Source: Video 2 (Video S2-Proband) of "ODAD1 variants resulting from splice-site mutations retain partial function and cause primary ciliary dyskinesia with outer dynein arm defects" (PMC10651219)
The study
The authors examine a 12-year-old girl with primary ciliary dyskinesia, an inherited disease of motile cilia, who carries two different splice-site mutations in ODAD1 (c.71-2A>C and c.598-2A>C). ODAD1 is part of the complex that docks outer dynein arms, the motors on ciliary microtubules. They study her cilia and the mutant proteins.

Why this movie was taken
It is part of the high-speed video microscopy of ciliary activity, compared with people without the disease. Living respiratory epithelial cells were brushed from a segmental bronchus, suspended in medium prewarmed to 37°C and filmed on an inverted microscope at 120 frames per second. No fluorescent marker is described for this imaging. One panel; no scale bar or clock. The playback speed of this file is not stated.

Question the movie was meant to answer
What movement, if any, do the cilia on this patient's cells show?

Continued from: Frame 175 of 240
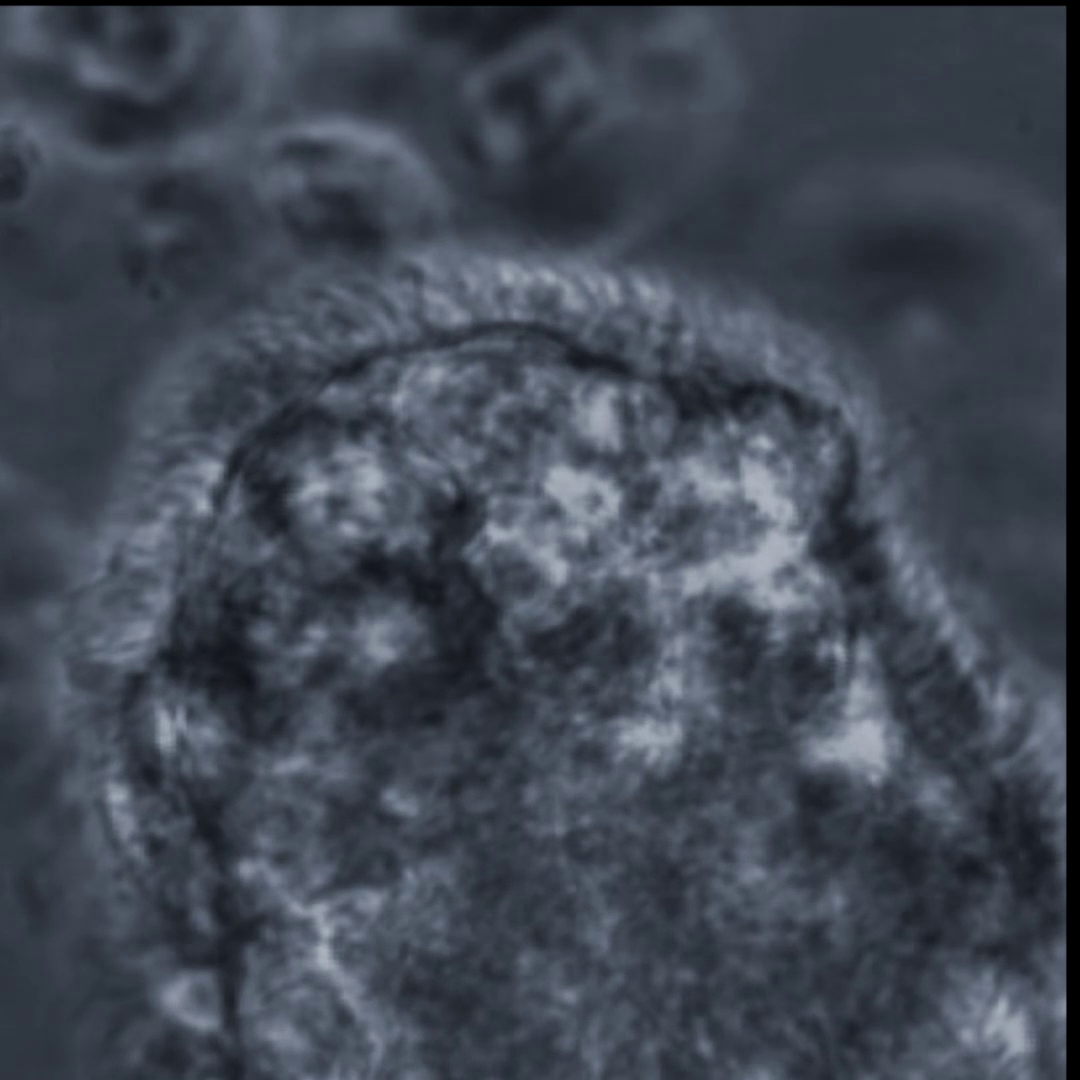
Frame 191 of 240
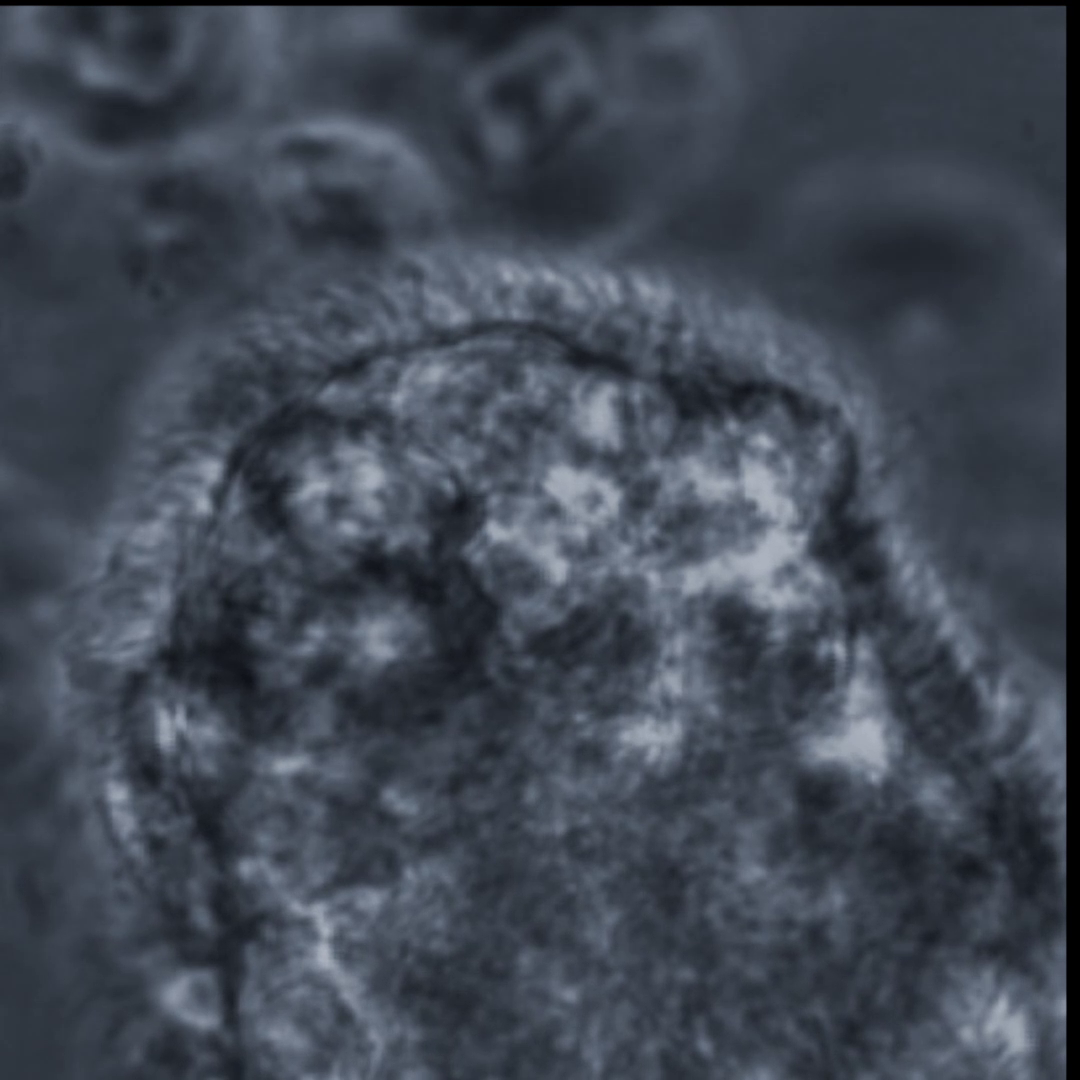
The cilia remain immotile: shafts over the crown keep their lean and spacing from apical border to tip, and neither flank bends or passes a wave. If every recorded frame was kept, this adds about 0.13 s, for a total near 1.6 s, or roughly sixteen beats at ten per second. The small particle in the open medium again shifts slightly, with no flow visible beside the fringe.

Human airway cilia carry different outer-arm motors along their length, with DNAH11 near the base and DNAH9 toward the tip; DNAH5 spans both regions. The movie shows neither a basal rocking nor a tip flicker, so no region visibly drives a bend. That fits a docking failure along much of the axoneme, but still cannot rule out run-down after brushing. Staining for DNAH5 would be a direct test: cells with a docking defect can make the motor yet fail to hold it in the cilium.

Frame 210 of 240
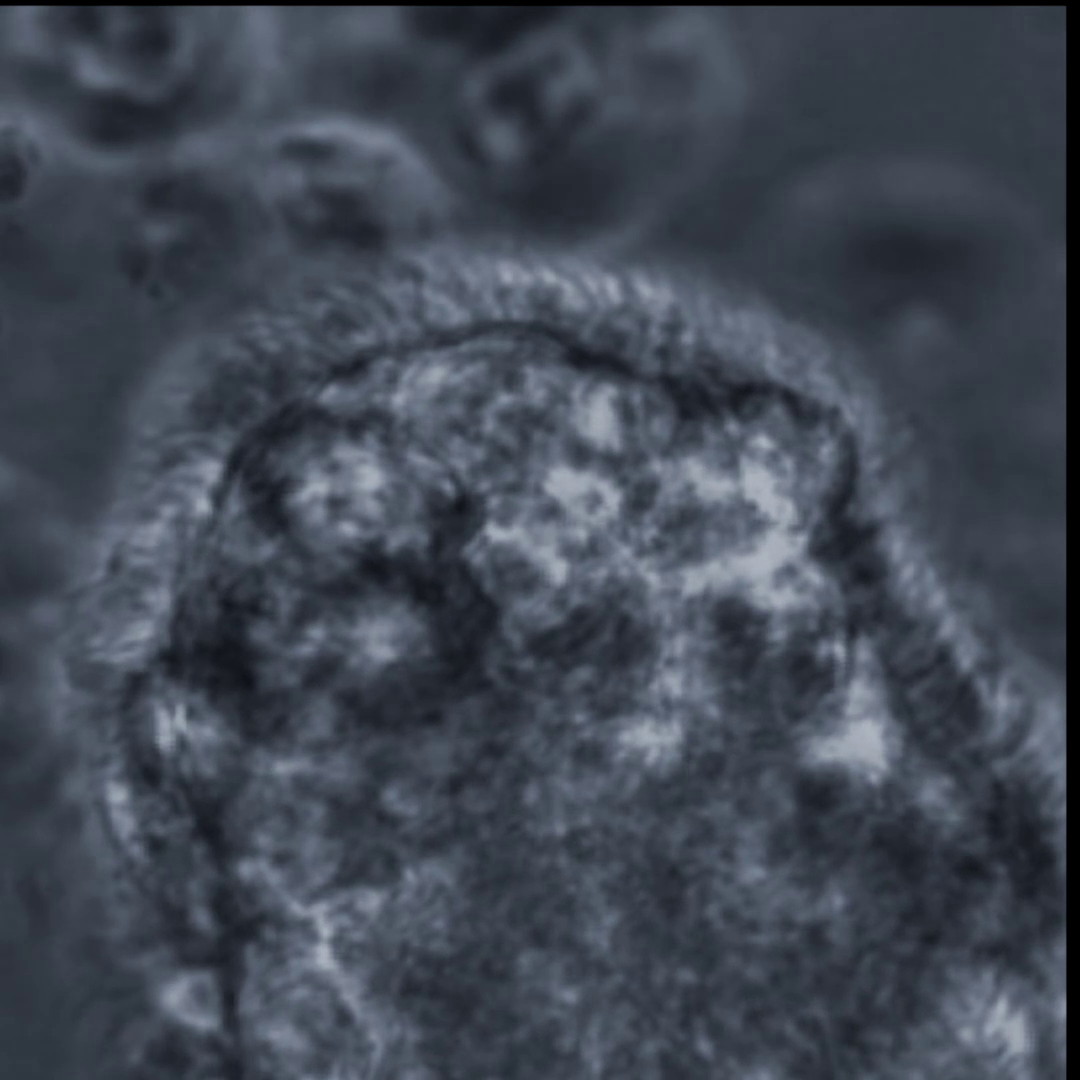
The cilia remain immotile: shafts over the crown keep their lean and spacing, and neither flank bends, twitches or passes a wave. If every recorded frame was kept, this adds about 0.16 s, for a total near 1.7 s, or roughly seventeen beats at ten per second. Beneath the apical border, the granules keep their places while the broad shading over them continues to shift. The particle in the open medium fades almost from view, probably because it is drifting out of focus, so it says nothing about ciliary flow.

In other work, docking complexes containing ODAD1 (also called CCDC114) sit every 24 nm along each doublet, matching the outer-arm repeat (PMC8595878), so losing them would remove motor sites along the whole shaft. Run-down after brushing remains the rival explanation. Making the membrane permeable and supplying ATP would help separate them: intact axonemes should restart if they had only run out of fuel, while those lacking outer arms should stay still or move weakly.

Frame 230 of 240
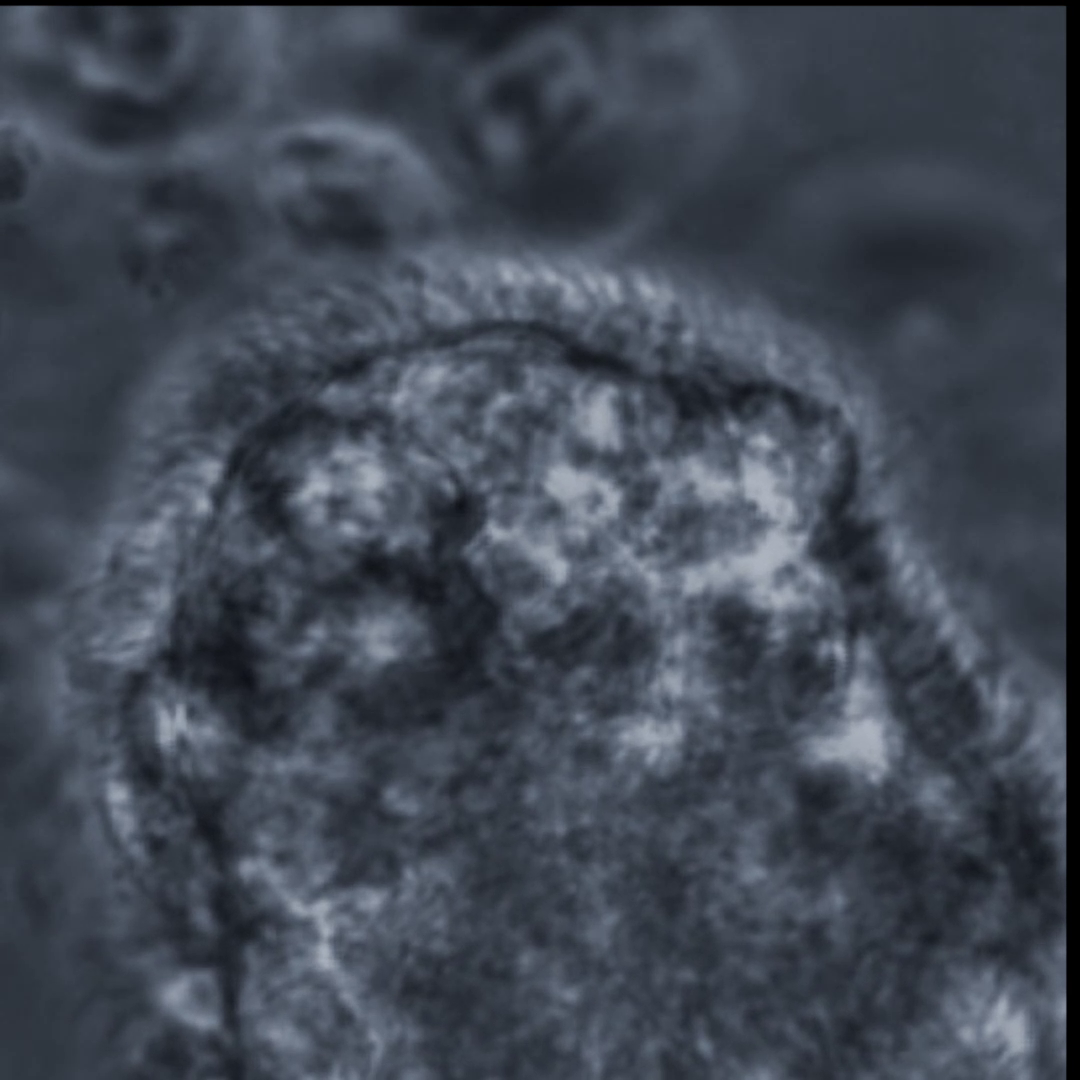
The cilia remain immotile: shafts over the crown hold their lean and spacing, and neither flank bends, twitches or passes a wave. If every recorded frame was kept, this adds about 0.17 s, for a total near 1.9 s, or roughly nineteen beats at ten per second. A loose cell beside the fringe changes slightly in outline, probably through drift or focus, and is not carried along.

In healthy airway cells, touch or ATP released by stressed neighbours raises calcium and cAMP and speeds the beat, partly through outer-arm regulation. Without docked outer arms, those signals would lack a main target, so stimulating these cells would probably restore little.

So far, the answer is no visible ciliary movement along this edge. In the paper's control clip the cilia beat in waves at about twelve per second if it too was filmed at 120 per second, so the recording method can show a healthy beat. In its other patient clip the cilia are not still: they rock shallowly at about four per second. The patient can therefore have weak residual motion, and either natural variation between cells or added run-down could account for the complete stillness here.

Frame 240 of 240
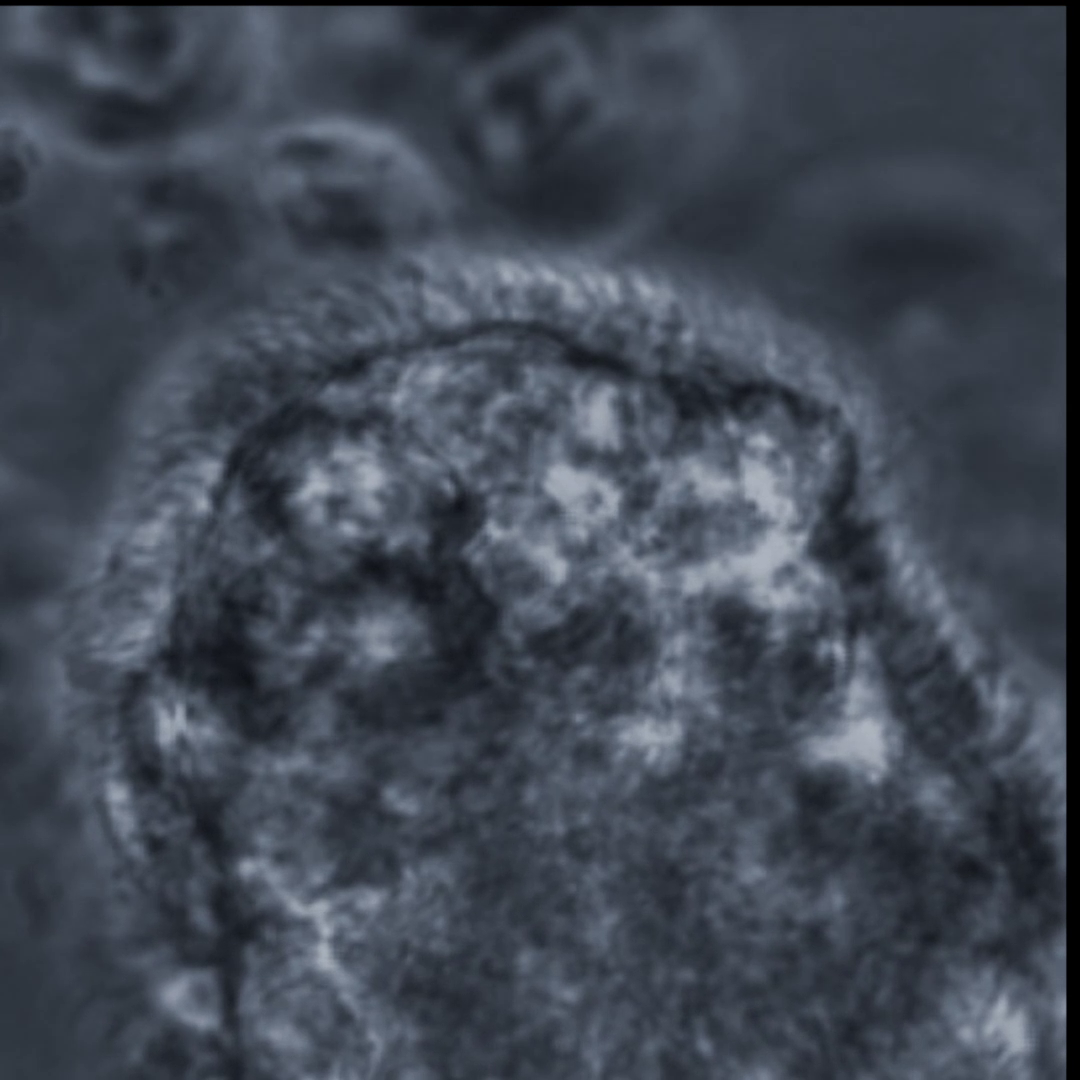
The cilia end the movie as they began, immotile: shafts over the crown keep their lean and spacing, and the fringe starts no stroke, twitch or wave. If every recorded frame was kept, this adds about 0.08 s, for a total near 2 s, or roughly twenty beats at ten per second.

The stillness holds along the crown and both flanks, although one flank resolves few single shafts, so its texture rather than individual cilia carries the evidence there. A regular movement of only one or two hundredths of the fringe's depth, at ordinary beating speeds, should have shown.

For this cluster, then, the cells have built a full ciliary fringe that performs no visible work on the fluid. The most likely reading, given the patient's mutations, is that too few outer arms dock to power a bend. It is not that the remaining motors can never bend a cilium, because the paper's other patient clip shows slow, shallow rocking; this cluster may sit at the still end of a weak range, or may also have run down after brushing. The movie establishes the immotility but not its molecular cause.

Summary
Bronchial multiciliated cells clear mucus when dynein motors slide the microtubule doublets of each cilium and bend it repeatedly. Outer arms supply most of the power, and in other work ODAD1 helps dock them (PMC8595878). These cells have built a dense ciliary fringe above an intact-looking apical border, but the fringe does no visible work. From frame 1 to frame 240, about 2 s at 120 frames per second, the shafts hold their lean and spacing. By about 0.6 s (frame 74) several healthy beats should have passed; by the end, roughly twenty at ten per second. No stroke, twitch or wave appears, and the cluster does not rock. A small particle in the open medium moves back and forth around one place, as at frames 74, 120 and 175, so the recording is not frozen and no steady flow carries it. Slow brightening and darkening of the crown, for example between frames 131 and 175, is ring-like shading that also crosses the cell bodies; it moves no shaft and is probably cast by something out of focus. Too few docked outer arms is the likely explanation, but run-down after brushing is not excluded.

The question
The cilia on this cluster show no visible movement. Frames 1, 74, 120, 175 and 240 show the same posture over the crown and flanks, and every frame between agrees: a regular sway of one or two hundredths of the fringe's depth, at ordinary beating speeds, should have been detectable. In the paper's control clip cilia beat at about twelve per second, counted at 120 frames per second, a healthy rate that supports every frame having been kept. In the other clip listed for this patient, cilia rock shallowly at about four per second. The patient's cilia are therefore not uniformly still: taken together, the two clips show a range from none to slow, shallow motion, as in other ODAD1 patients, whose cilia are mostly immotile with a few beating stiffly (PMC8835943). The movie cannot show whether outer arms are missing, rare twitches outside these 2 s are untested, and the file is linked to her only by its number.

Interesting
First, neighbouring shafts share one lean across the crown. That could reflect a common passive posture or ATP-depleted rigor; it does not prove aligned beat axes, and basal bodies were misoriented in ODAD1-deficient cultures (PMC13039848). I am confident of the lean, unsure of its cause. Permeabilised cells could be given ATP, and basal feet mapped by electron microscopy.

Second, this cluster is fully still while the patient's other clip rocks slowly. Some cells may dock a few outer arms or have more effective inner arms, or this cluster may have lost ATP on top of the inherited defect. I am confident of the difference, not of the cause. Many clusters filmed at set times after brushing, then stained for DNAH5 and ODAD1, would separate these. The dense fringe shows that a normal beat is not needed to build cilia, although ODAD1-deficient cultures elsewhere had fewer ciliated cells (PMC13039848).

Third, a loose cell above the crown sharpens between about frames 56 and 80 and is softer again by frame 240, while the cluster stays in similar focus. It may be drifting or tilting by itself; weak flow from moving cilia outside the focal plane is possible. My confidence in any biological cause is low. Tracking beads at several focal depths, beside patient and control cells, would test for flow.

